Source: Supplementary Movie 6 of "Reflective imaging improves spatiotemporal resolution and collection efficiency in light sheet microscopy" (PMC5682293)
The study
The authors place samples on mirrored coverslips in a dual-objective light-sheet microscope (0.8/0.8 NA diSPIM), so that direct and reflected views are recorded together, and combine the views computationally by deconvolution. They test this on cultured cells and nematode embryos.

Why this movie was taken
It shows the same sample as Supplementary Movie 5, a live human osteosarcoma U2OS cell with no drug treatment, as raw and processed data side by side. Left column: raw view; right column: deconvolved ("Decon"). Top row: TurboGFP-Lck, which labels the plasma membrane, endocytic machinery and Golgi compartment. Bottom row: Tom20-mApple, which labels the outer mitochondrial membrane. All panels are greyscale. The images are probably maximum intensity projections, but the available caption is cut short. One two-colour volume was taken about every 5 s; the printed clock (min:sec) runs from 00:00 to 20:45. Scale bar 10 µm.

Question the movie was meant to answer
How do the raw and deconvolved images of each marker compare, and what can be seen of the membrane and mitochondria over time in each?

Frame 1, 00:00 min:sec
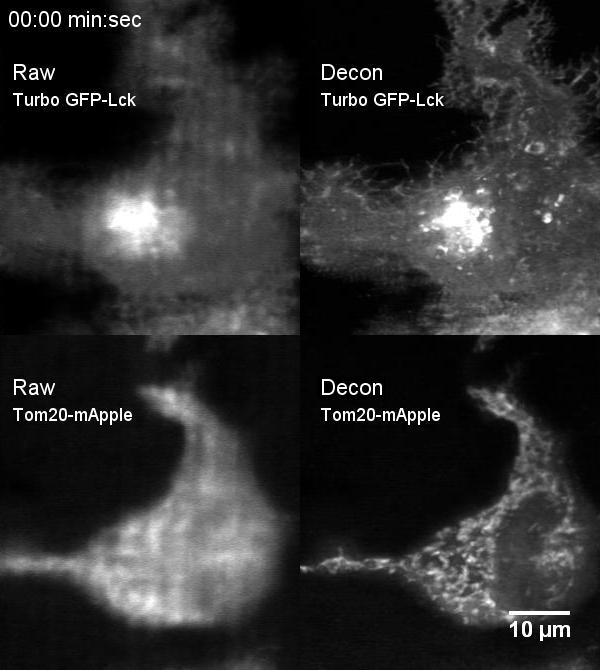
This is a living, untreated U2OS osteosarcoma cell, with two membrane systems followed together. Lck's membrane anchor, known from other work to be myristate plus palmitate, sends it between Golgi, plasma membrane and endosomes; its dually palmitoylated relative Fyn is trapped at the Golgi by palmitoylation and returned to the surface by vesicles (PMC5524651). TurboGFP-Lck therefore reports surface shape and vesicle traffic. Tom20 is a receptor of the outer-membrane import machinery, so Tom20-mApple outlines mitochondria, which normally travel on microtubules and continually fuse and divide.

The cell appears to be in interphase: its mitochondria surround an intact oval nucleus. Optical sections of the same cell in the paper's companion movie show a domed body, still broad 3.7 µm above the coverslip, with thin sheets and filopodia at coverslip level. The mitochondria are short, winding tubules packed on one side of the nucleus and in file along two arms; a separate clump within the nuclear outline is also present in the section at 1.1 µm, so it may lie in a nuclear recess. The intense Lck cluster beside the nucleus is probably Golgi plus recycling endosomes, and already includes dark-centred vacuoles at its lower edge, probably enlarged endosomes or macropinosomes. A larger Lck loop marks the base of the upper arm, and the strong membrane along the lower border probably belongs to a neighbouring cell. In the raw views, blur hides the fibres, individual mitochondria and most of the nuclear outline, but faint dark lumens show in the cluster. One frame cannot show movement.

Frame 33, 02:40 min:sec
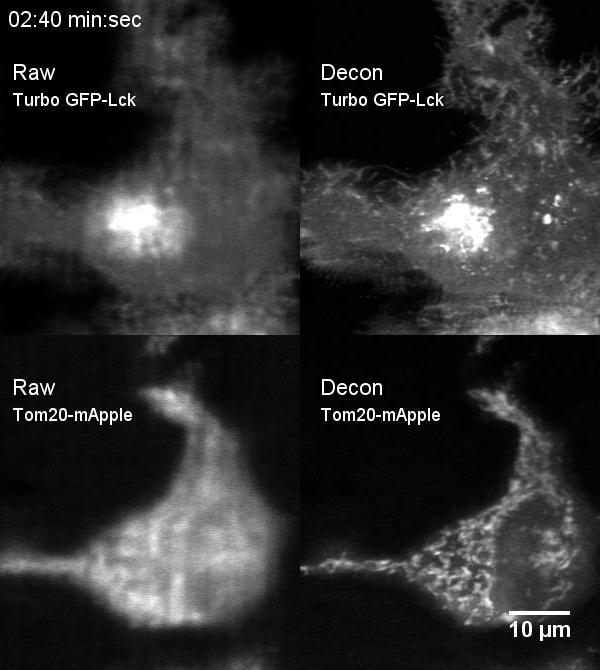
The cell keeps its overall layout while its surface and endocytic membranes remodel within tens of seconds. The Lck loop at the base of the upper arm, about 3 µm long, is intact at 00:25; the wall on its left-arm side then fades, and it is gone by about 01:20. The opposite wall stays as a compact patch to 02:40. Companion sections show a patch there at coverslip level, with a partner beside it, so the stable part is probably a local membrane accumulation on the underside. Loss of one wall would suit a macropinosome or fold opening out over that patch, and fading is also possible.

The juxtanuclear cluster holds its place, as expected of a Golgi and recycling centre probably anchored by microtubules, and the dark-centred ring at its lower edge persists and becomes easier to see. Along the upper edge of the left arm, upright fibres give way to longer, curved ones arching over the margin. This mobility favours actin-based filopodia over anchored retraction fibres there. Mitochondria rearrange locally, most clearly around the upper end of the nucleus, but the sampling cannot establish fission or fusion. The raw views show the underside patch but neither the lost wall nor the moving fibres.

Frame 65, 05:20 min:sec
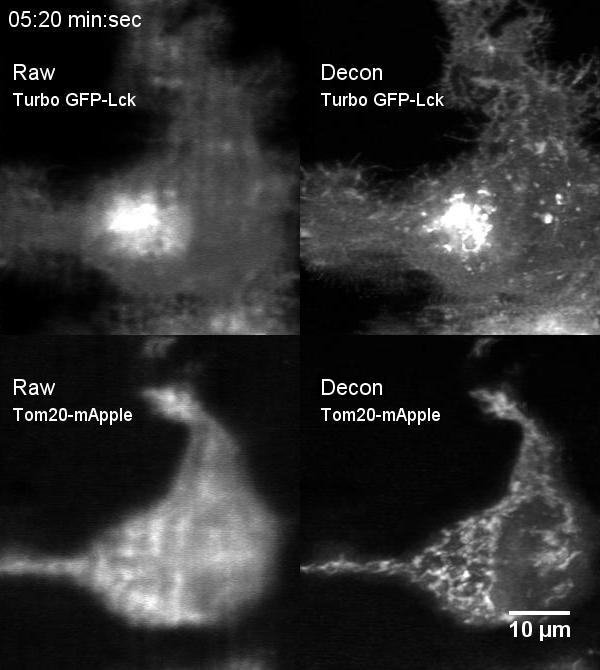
The cell keeps turning over its edge protrusions while its internal layout holds. Along the left arm, the long fibre arching over the margin gives way by about 04:25 to a shorter arch and small upright fibres. Meanwhile thin, straight fibres reach from the upper arm into the gap between the arms, visible by 03:45 and still long at 05:20. Loss in one place and growth in another fits filopodia, whose length balances actin assembly at the tip against retrograde flow and depolymerisation (PMC4939473); some fibres may simply have swung in or out of view.

The two intense Lck vesicles over the nuclear region barely move. The crescent-shaped one coincides, in sections of the same cell 3.7 µm above the coverslip, with one side of a fainter ring, so it is probably a thick part of a vacuole's wall. The ring at the lower edge of the juxtanuclear cluster remains, with its lumen. Below the cluster, Lck carriers are short and elongated at 03:30 and more compact by 05:20.

Mitochondria at the tip of the upper arm become more tightly bunched, while those over the nuclear region form longer, branching threads; fusion, or tubules moving into overlap, could explain the threads. The raw views show neither the fibre turnover nor the threads.

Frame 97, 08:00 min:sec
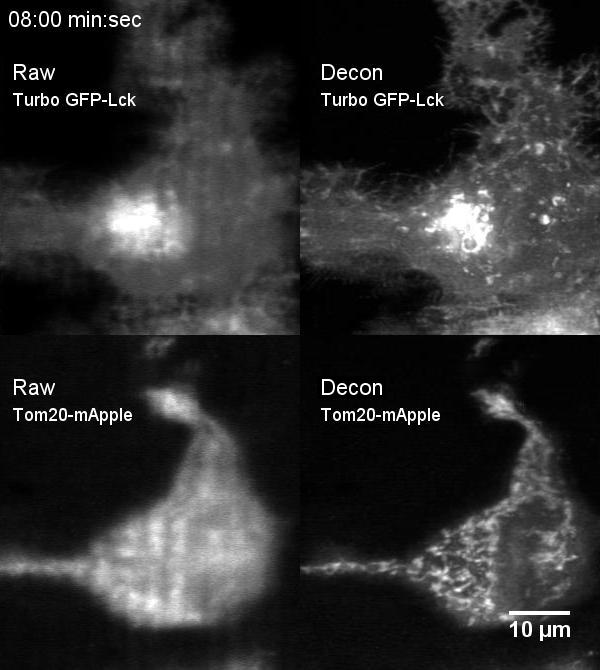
The cell draws the mitochondria of its upper arm into a denser group at the tip, while small carriers and surface protrusions turn over around stable compartments. By 08:00 the tip mitochondria are clearly more compact than at 05:20 and the file joining them to the arm's shaft is narrower. Transport along microtubules would do this, as would narrowing of the arm itself.

The Lck ring at the lower edge of the juxtanuclear cluster has now lasted eight minutes, since the movie began, and shows a clear dark lumen, so it is probably an enlarged endosome or a maturing macropinosome. Below the cluster, scattered puncta give way from about 07:05 to a ring of short pieces and then to worm-like membranes, as expected of tubular endosomal or recycling carriers, though their direction of travel is unclear. Over the nuclear region, the round vesicle persists while its crescent-shaped neighbour opens into a hook.

A straight fibre rises where the left arm meets the body at 05:45, leans across by 07:25 and arches along the margin by 08:00; such swinging about a fixed base favours a free filopodium over an anchored retraction fibre. Fibres reaching into the gap from the upper arm are shorter or fainter by 08:00. The raw views show the ring's lumen faintly and the tip bunching, but not the carriers or fibres.

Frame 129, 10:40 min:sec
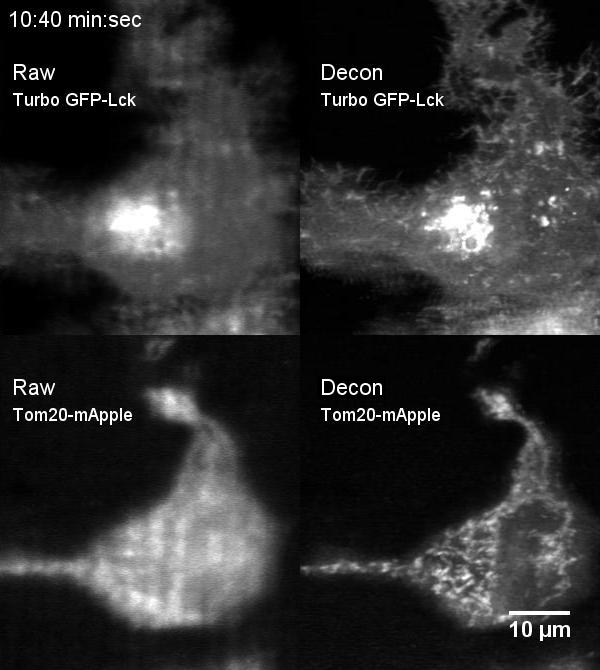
The cell clears one set of membrane carriers while its long-lived vacuoles and main compartments stay put. Below the juxtanuclear cluster, the worm-like Lck membranes form a hooked or branched piece at 08:25 to 08:55, contract to compact patches, one with a short tail, by about 09:20, and are mostly faint puncta at the end. Tubular endosomes breaking into vesicles or delivering their membrane would fit, but so would departure. The ring at the cluster's edge keeps an equally clear lumen throughout, about 1.6 µm across, so it neither shrinks nor fills.

Over the nuclear region the round vesicle stays put while the crescent changes shape; it still lies against the wall of a vacuole that companion sections show with a clear dark lumen at 3.7 µm. At the base of the upper arm, small puncta above the compact Lck patch merge with it in projection by about 10:00 and it strengthens; its partner beside it was there before, so the patch has not divided.

The arching fibre on the left arm shortens to a hook and curls into a loop at the margin by 10:40. In the upper arm, mitochondria remain bunched at the tip and the file joining them to the shaft stays thin. The raw views show the paired patches and the ring's lumen, but not the carriers or curled fibre.

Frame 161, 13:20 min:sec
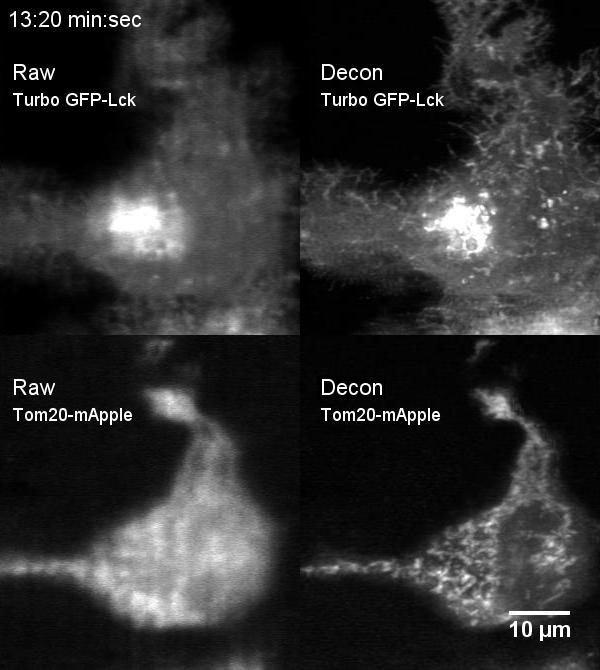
The cell loses one of two membrane accumulations on its underside and sends out new protrusions, while its deeper compartments stay put. At the base of the upper arm, the larger Lck patch stretches into a streak toward its partner by about 11:40 and remains compact at 13:20. The partner fades between about 12:00 and 13:20, in the projection and, more clearly, in coverslip-level sections of the same cell. Such flat patches could be folds, clusters of vesicles near the surface or adhesion-linked membrane; one membrane label cannot separate them, but the loss of one and not the other argues for local remodelling rather than general bleaching.

Fine fibres fan out from a strongly labelled point on the upper arm into the gap by 12:00, and one then swings through a wide angle over the next minute, as expected of filopodia growing and pivoting on a shared base. The curled fibre at the left arm's margin keeps its loop form.

The ring at the cluster's edge has kept its lumen for over thirteen minutes, which favours a long-lived endosome over rapid maturation and collapse. Over the nuclear region, the round vesicle persists while its neighbour becomes smaller spots. Mitochondria reshuffle locally and stay bunched at the upper arm's tip, with no fission or fusion demonstrable. The raw views also show the partner patch fading, but miss the fibres.

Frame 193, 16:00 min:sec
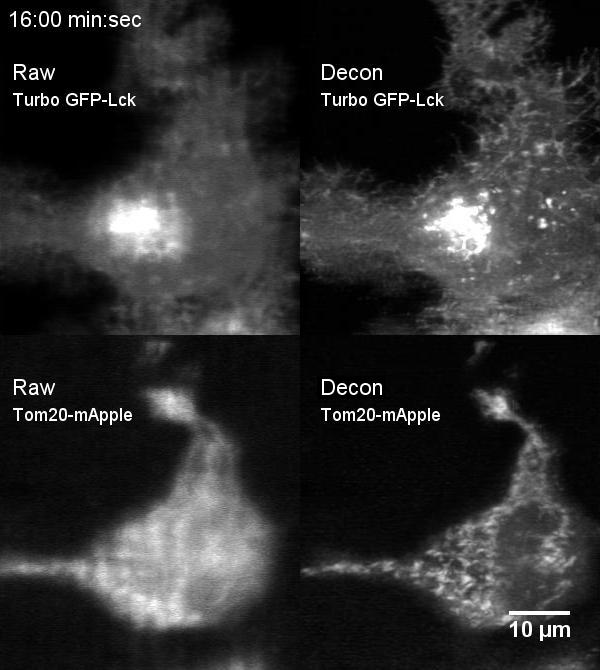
The cell withdraws and pivots protrusions near the arm junction while its main compartments hold. The fan of fibres at the base of the upper arm is reduced by about 14:15, when one fibre stands lower down toward the junction. It remains there through about 15:40, changing angle and straightening, and is less distinct at 16:00. Retraction as rearward actin flow outpaces tip assembly would fit its loss, as would tilting out of view. The curled fibre on the left arm's margin persists as a loop through the interval; in other cell types, bending and coiling of filopodia have been explained by twist building up in their actin core (PMC8960877).

Below the juxtanuclear cluster, the curved Lck carrier of 13:20 is still elongated at 14:40 and shrinks to a small upright piece among puncta by 16:00, slower than the earlier clearance of tubular membranes; scission and departure both remain possible. The ring at the cluster's edge keeps its lumen unchanged. Vesicles over the nuclear region change outline but remain near their sites, and the larger Lck patch at the arm's base also persists.

Mitochondria keep the perinuclear network with local reshuffling, while the file joining the upper arm's tip group to its shaft thins further. The raw views still miss the fibre and carrier changes.

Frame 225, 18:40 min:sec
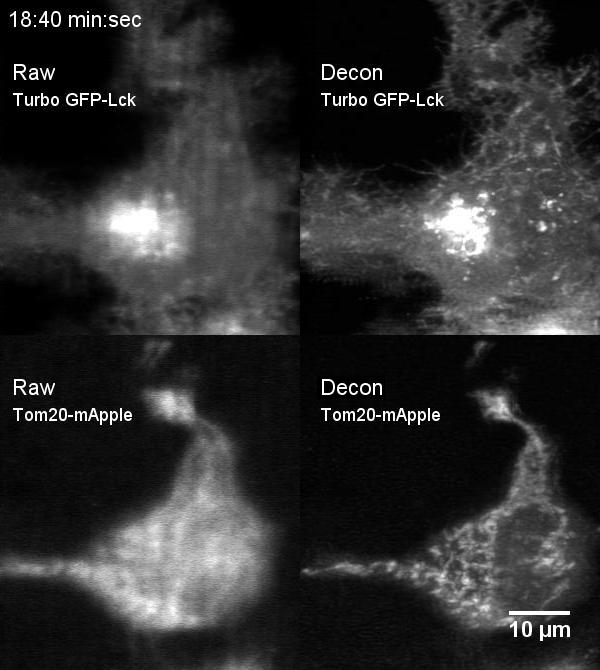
The cell rebuilds long protrusions where its left arm meets the body, while its endosomes and mitochondria stay near their sites. A fibre lies along the margin at this junction from about 16:25 to 17:15 and is not distinct by about 17:40; by 18:00 a long, curved one sweeps out from the same place, reaching about 7 µm at 18:40. Filopodia whose tip assembly outpaces rearward flow would lengthen this way, although bending into view could add apparent length. On the left arm's margin, the loop opens into a long fibre with a free end. Long, thin Lck lines also become distinct over the sheet between the nucleus and the upper arm by 18:40, probably filopodia or folds on the upper surface, though tubular carriers are possible.

The ring at the cluster's edge keeps its lumen, with a second, fainter dark-centred vacuole beside it, consistent with the group of vacuoles that sections show there. The larger Lck patch at the upper arm's base weakens slightly but remains. Over the nuclear region, the lower vesicle persists while small neighbours regroup.

Mitochondria shift only locally, and the tip group of the upper arm hangs on a file only a tubule or two wide. The raw views show the lumen faintly and the tip group plainly, but miss the fibres.

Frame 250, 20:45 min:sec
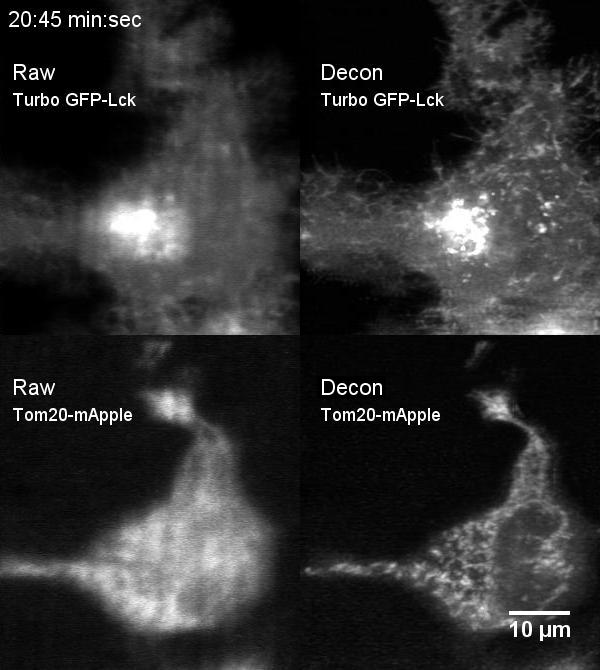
The cell swings long protrusions about a fixed root at the junction of its left arm and body. The fibre lying along the margin at 18:40 tips upright by 18:50 to 19:05, lies down again with a bent end by 19:20, straightens at a slant by about 19:50, and stands beside a second upright fibre at 20:00. Its length stays near 6 to 7 µm through most of these swings, so they look like pivoting rather than repeated loss and regrowth; only after 20:05 do the fibres clearly shorten. Filopodia in other cells sweep and buckle through twisting of their actin core (PMC8960877), although gentle fluid movement could also swing them. Either way, fibres this mobile are not anchored to the coverslip along their length. On the left arm's margin, the long fibre curls back into a loop. Over the sheet between nucleus and upper arm, most of the long Lck lines break into short dashes, which weakens the case for stable folds.

The ring at the cluster's edge still has its lumen, having lasted the whole movie, which supports a long-lived endosome. The lower vesicle over the nuclear region also persists, while its small neighbours regroup.

Mitochondria keep their perinuclear mesh and, in the upper arm, end as a dense tip group on a thin file, with no demonstrable fission or fusion. Across the movie, the raw views preserve overall layout, the tip bunching and faint vacuole lumens; deconvolution adds the fibres, the carriers and separate tubules.

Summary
This interphase U2OS cell keeps a stable internal plan while its membranes turn over. TurboGFP-Lck reports the surface, endosomes and an intense juxtanuclear cluster, probably Golgi plus recycling endosomes; Tom20-mApple outlines mitochondria around the nucleus and along two arms. Rapid changes occur at the surface and in carriers. A large Lck loop at the upper arm's base loses one wall by about 01:20, leaving a compact patch that lasts to the end, while a partner patch fades between about 12:00 and 13:20. Worm-like carriers gather near 07:05 and are mostly gone by 10:40; another shortens between 14:40 and 16:00. Fibres along the left arm and in the gap lengthen, shorten, curl and swing about fixed roots, as expected of free filopodia. Other compartments last: the cluster holds its place, and a dark-centred ring at its edge is present from 00:00 to 20:45. Mitochondria mostly shuffle locally, but those in the upper arm bunch at its tip, mainly by 08:00, while the file joining them to the shaft keeps thinning to the end. No fission or fusion event is demonstrable.

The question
The movie answers this clearly for visible detail, but only partly for dynamics and fidelity. At 00:00, raw Lck shows the cluster, a diffuse sheet and faint dark lumens within the cluster, while the deconvolved view resolves filopodia-like fibres, separate vesicles and ring walls. Raw Tom20 shows the two arms and a hazy body; deconvolution separates short tubules and outlines the nucleus. Over time, deconvolution shows the loop losing its wall (00:25 to 01:20), carrier turnover (07:05 to 10:40) and fibre swinging (18:40 to 20:05), which raw views miss. The tip bunching, the long-lived lumen and the fading of the partner patch show in both, so these do not depend on deconvolution. No independent reference tests the finest deconvolved structures. Sections of the same cell in the companion movie place the paired patches at the coverslip, but this movie alone cannot prove fusion, fission or which surface a structure lies on.

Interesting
1. Upper-arm mitochondria gather at the tip while their link to the body thins; from start to end the link's signal falls by about a fifth in both raw and deconvolved views. This could reflect microtubule transport with tip anchoring, or narrowing of the arm's core; raw signal also falls in the shaft, so bleaching may contribute to the loss. The bunching is fairly certain, the cause is not. Label microtubules and test whether depolymerising them or depleting the Miro adaptors prevents it.

2. A fibre at the arm junction swings repeatedly about one root between 18:40 and 20:05, keeping a length near 6 to 7 µm. Filopodia in other cells sweep by twisting their actin core (PMC8960877), but fluid movement is possible and identity across 5 s gaps is assumed. Confidence in the swinging is good, in its cause low. Label actin, image faster, and compare cells depleted of myosin V or X.

3. Lck-bounded rings have very different lifetimes: the loop at the arm's base opens within about a minute and a half of the start, while the ring beside the cluster lasts the whole movie. They may be a macropinosome or surface fold versus long-lived endosomes. The difference is clear, though what each ring contains is unknown. Add fluorescent dextran with Rab5 and Rab7 markers, and track rings in every volume.

